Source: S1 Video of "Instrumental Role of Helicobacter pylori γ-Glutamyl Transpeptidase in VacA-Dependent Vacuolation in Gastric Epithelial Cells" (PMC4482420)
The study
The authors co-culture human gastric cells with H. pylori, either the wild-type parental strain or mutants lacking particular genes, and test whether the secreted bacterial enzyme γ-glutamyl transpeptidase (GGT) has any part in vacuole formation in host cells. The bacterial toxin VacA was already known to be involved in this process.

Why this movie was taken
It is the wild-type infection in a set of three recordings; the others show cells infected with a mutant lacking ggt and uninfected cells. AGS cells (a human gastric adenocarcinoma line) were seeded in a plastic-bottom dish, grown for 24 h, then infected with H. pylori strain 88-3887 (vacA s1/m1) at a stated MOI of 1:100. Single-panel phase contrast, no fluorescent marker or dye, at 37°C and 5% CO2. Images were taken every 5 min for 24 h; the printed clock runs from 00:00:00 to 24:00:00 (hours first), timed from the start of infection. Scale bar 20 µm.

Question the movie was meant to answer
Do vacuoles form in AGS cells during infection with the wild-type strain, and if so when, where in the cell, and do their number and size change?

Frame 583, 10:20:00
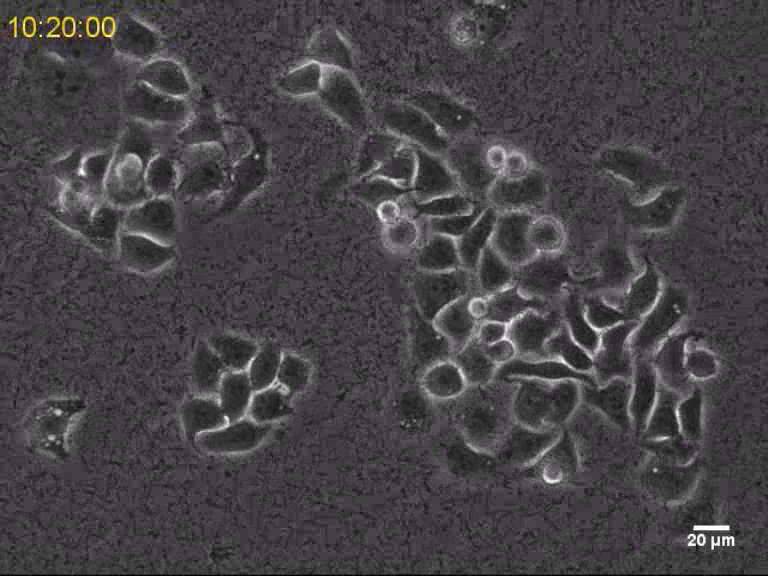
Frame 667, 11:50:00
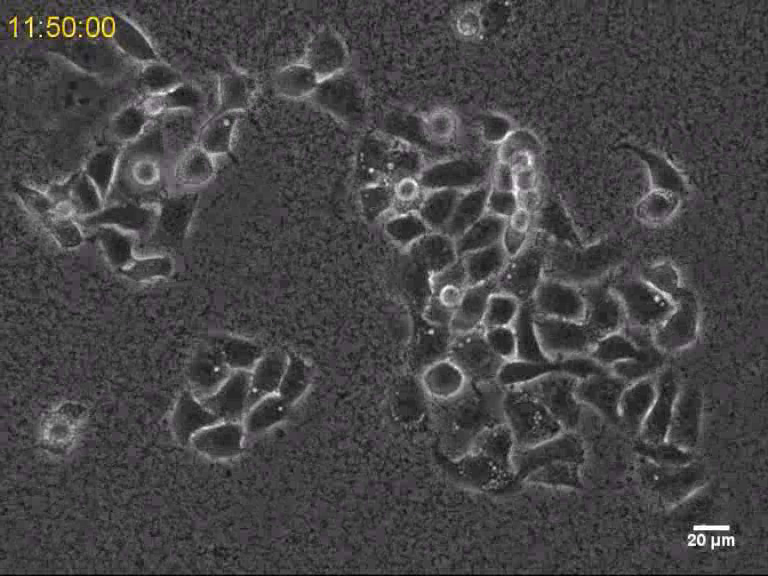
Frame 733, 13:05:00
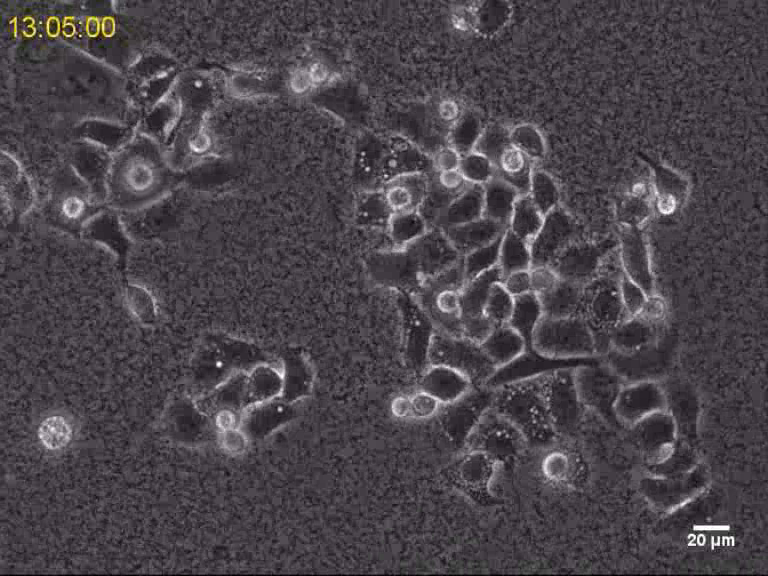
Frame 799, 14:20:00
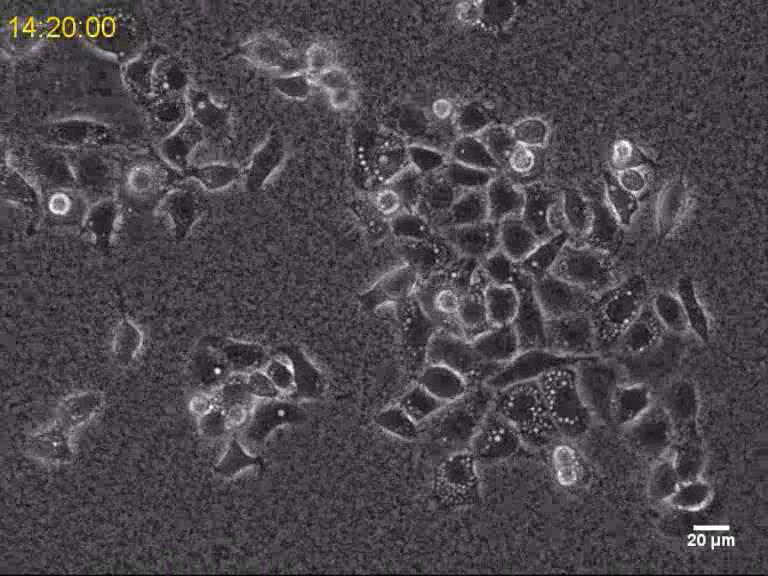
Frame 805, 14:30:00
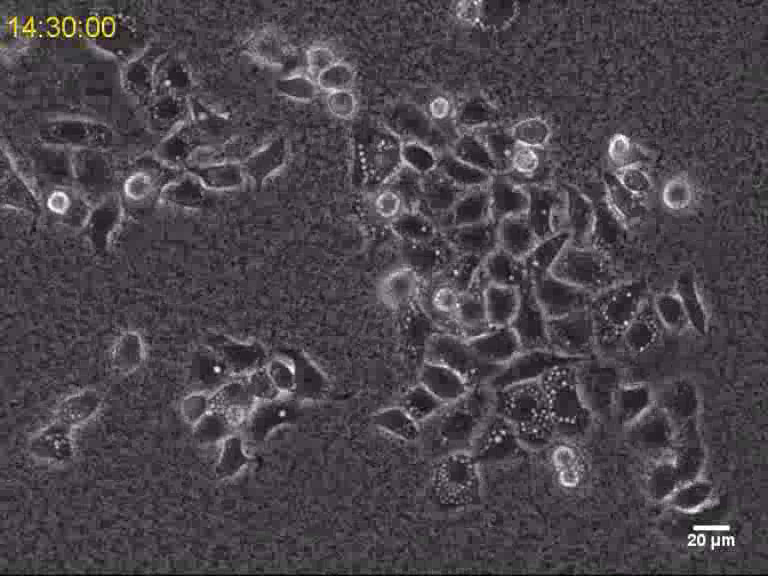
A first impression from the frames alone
Late onset followed by hours of cell-to-cell asynchrony under one shared bacterial carpet. Seen: no definite vacuoles for about 10 h. Granules then cluster in a few cells (10:45-11:50), some cells hold dense perinuclear fields by 14:20, and touching neighbours stay uniformly dark until after 16:00. By 17:30 most cells are affected. The bacteria close into a carpet just before the first wave. Known: purified VacA acts within a few hours. Inference: bacterial growth may set the common delay, as a dose threshold for toxin, ammonia or both, while a host property sets each cell's own delay. All cells share the same medium, so dose in solution alone does not easily explain the spread.

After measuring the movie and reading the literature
Infected cells form vacuoles hours apart
In one dish of stomach-derived cells infected with H. pylori, visible vacuoles are rare for about ten hours, and 27 of 31 well-tracked cells then begin forming them at times spread over about five hours, for reasons this movie cannot settle.

What cannot be tested comes first. No movie varies MOI, replaces bacteria with conditioned medium, measures toxin or ammonia, or marks the cell cycle, and bacteria on each cell cannot be counted. The cause of the delay and of the spread is therefore open.

What is seen holds up. In the wild-type infection, bright round spots stay few for about eight hours, are modestly raised at ten and climb steeply between about 14 and 20 h; uninfected cells lack that rise. Granules first gather around the nuclei of a few cells, and by 14:20 crowded cells touch clear ones. Of 31 well-tracked cells, 27 reached a sustained three granules by about 20.8 h, with a median of 16.1 h and a 10-90% range of 12.8-18.1 h. Other thresholds give spans of 4.5-5.4 h. Differences of at least 3 h between adjacent cells occur in 6-12 of 31 pairs, depending on disk size, when cells without onset are ranked last, and in only 3 of 26 pairs when both must start (22-px disk). One isolated cell has granules by about 7:35.

The explanation is only partly tested. Bacterial texture rises gradually and levels off near 13 h, without a closure just before the first wave. This fits a rising dose but does not prove it. Free-edge distance, crowding and halo brightness do not predict onset. A first test suggested that neighbours resemble each other, but the effect fades when counting disks are shrunk to limit shared granules (p 0.25-0.29 at 14 px), and is absent at 50-80 px. I no longer claim it. Division is suggestive in single lineages and null as a group effect in well-tracked cells.

The mutant lacking GGT shows a long delay and a mosaic by eye. I had taken this to mean GGT ammonia does not affect the delay; the paper's Fig 2C goes against that, with wild type already above the mutant at 12 h.

The same panel plots the bulk delay: neutral red is flat to 8 h and rises from 12 h. The text also reports vacuoles in the first 12 h. The delay is thus the paper's own result. Mixed cells are pictured, but I found no description of asynchrony. What remains new is a per-cell onset spread in one field, a familiar kind of variation whose cause is untested.

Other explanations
1. Local bacterial contact differs between cells (about 0.35, compatible with the above). Proxies are null: distance to free edge |rho|<=0.09, crowding area |rho|<=0.08, n=37. Bacteria on or under cells were not measurable, so untested directly.
2. Shared lineage or neighbourhood (about 0.2). First test favoured it (1.81 vs 2.96 h, p=0.001). But counting disks can share granules between touching cells: p is 0.013-0.014 at 16 px and 0.25-0.29 at 14 px, 0.13-0.23 at 12 px; no effect at 50-80 px at any radius (p 0.34-0.93). Smaller disks also detect fewer onsets and so have less power. Not established.
3. Visibility (about 0.25). Halo brightness does not predict onset (rho -0.09 to 0.24, p>=0.16) and compact cells later show clear vacuoles, but small granules in thick cells or compressed blocks can be missed.
4. Recent division (about 0.2 as contributor). One granulated cell divided and its daughters began with few granules; one bare mother gave two late daughters. Group test in well-tracked cells is null: 16.5 vs 16.7 h, 5 vs 26, p=0.91; all-cell p 0.017-0.74 by threshold. Cell 23's line kept granules through division.
5. Pure chance timing in identical cells (about 0.2): not excluded now that neighbour similarity is unsettled.
6. Display or compression artefact (under 0.05): uninfected control lacks the rise.

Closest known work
Nearest: PMC4482420 (source, opened), same movie; delay reported and plotted in bulk (Fig 2C). Left as new: the per-cell onset spread in 31 tracked cells of one WT field. PMC4926140 (opened, passages): VacA review, vacuolation within a few hours of added toxin; no per-cell timing in passages read. PMC8777890 (opened, passages): AGS infection, bulk neutral red, 4 h live imaging at MOI 50; no per-cell onset. PMC8069053 (opened, passages): 26695 broth lag 0-12 h; no vacuole timing. PMC13098198 and PMC11347022 (abstract openings only, not opened): infection heterogeneity in general; vaccinia single-cell timing.

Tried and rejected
Neighbour or lineage clustering: first significant, not robust to smaller counting disks, so withdrawn as a finding. GGT ammonia having no part in the delay: withdrawn after Fig 2C. Sudden bacterial closure as trigger: rise is gradual. Free edge, crowding, halo: null. Vertical position in the field: null, |rho|<=0.26, p>=0.15. Division as a general delay: null in well-tracked cells. Refractory cells: a clear strip persists to 24 h but may be a thin edge of another cell. Top-row tracks excluded from the confident set. One analysis call failed and was rerun.

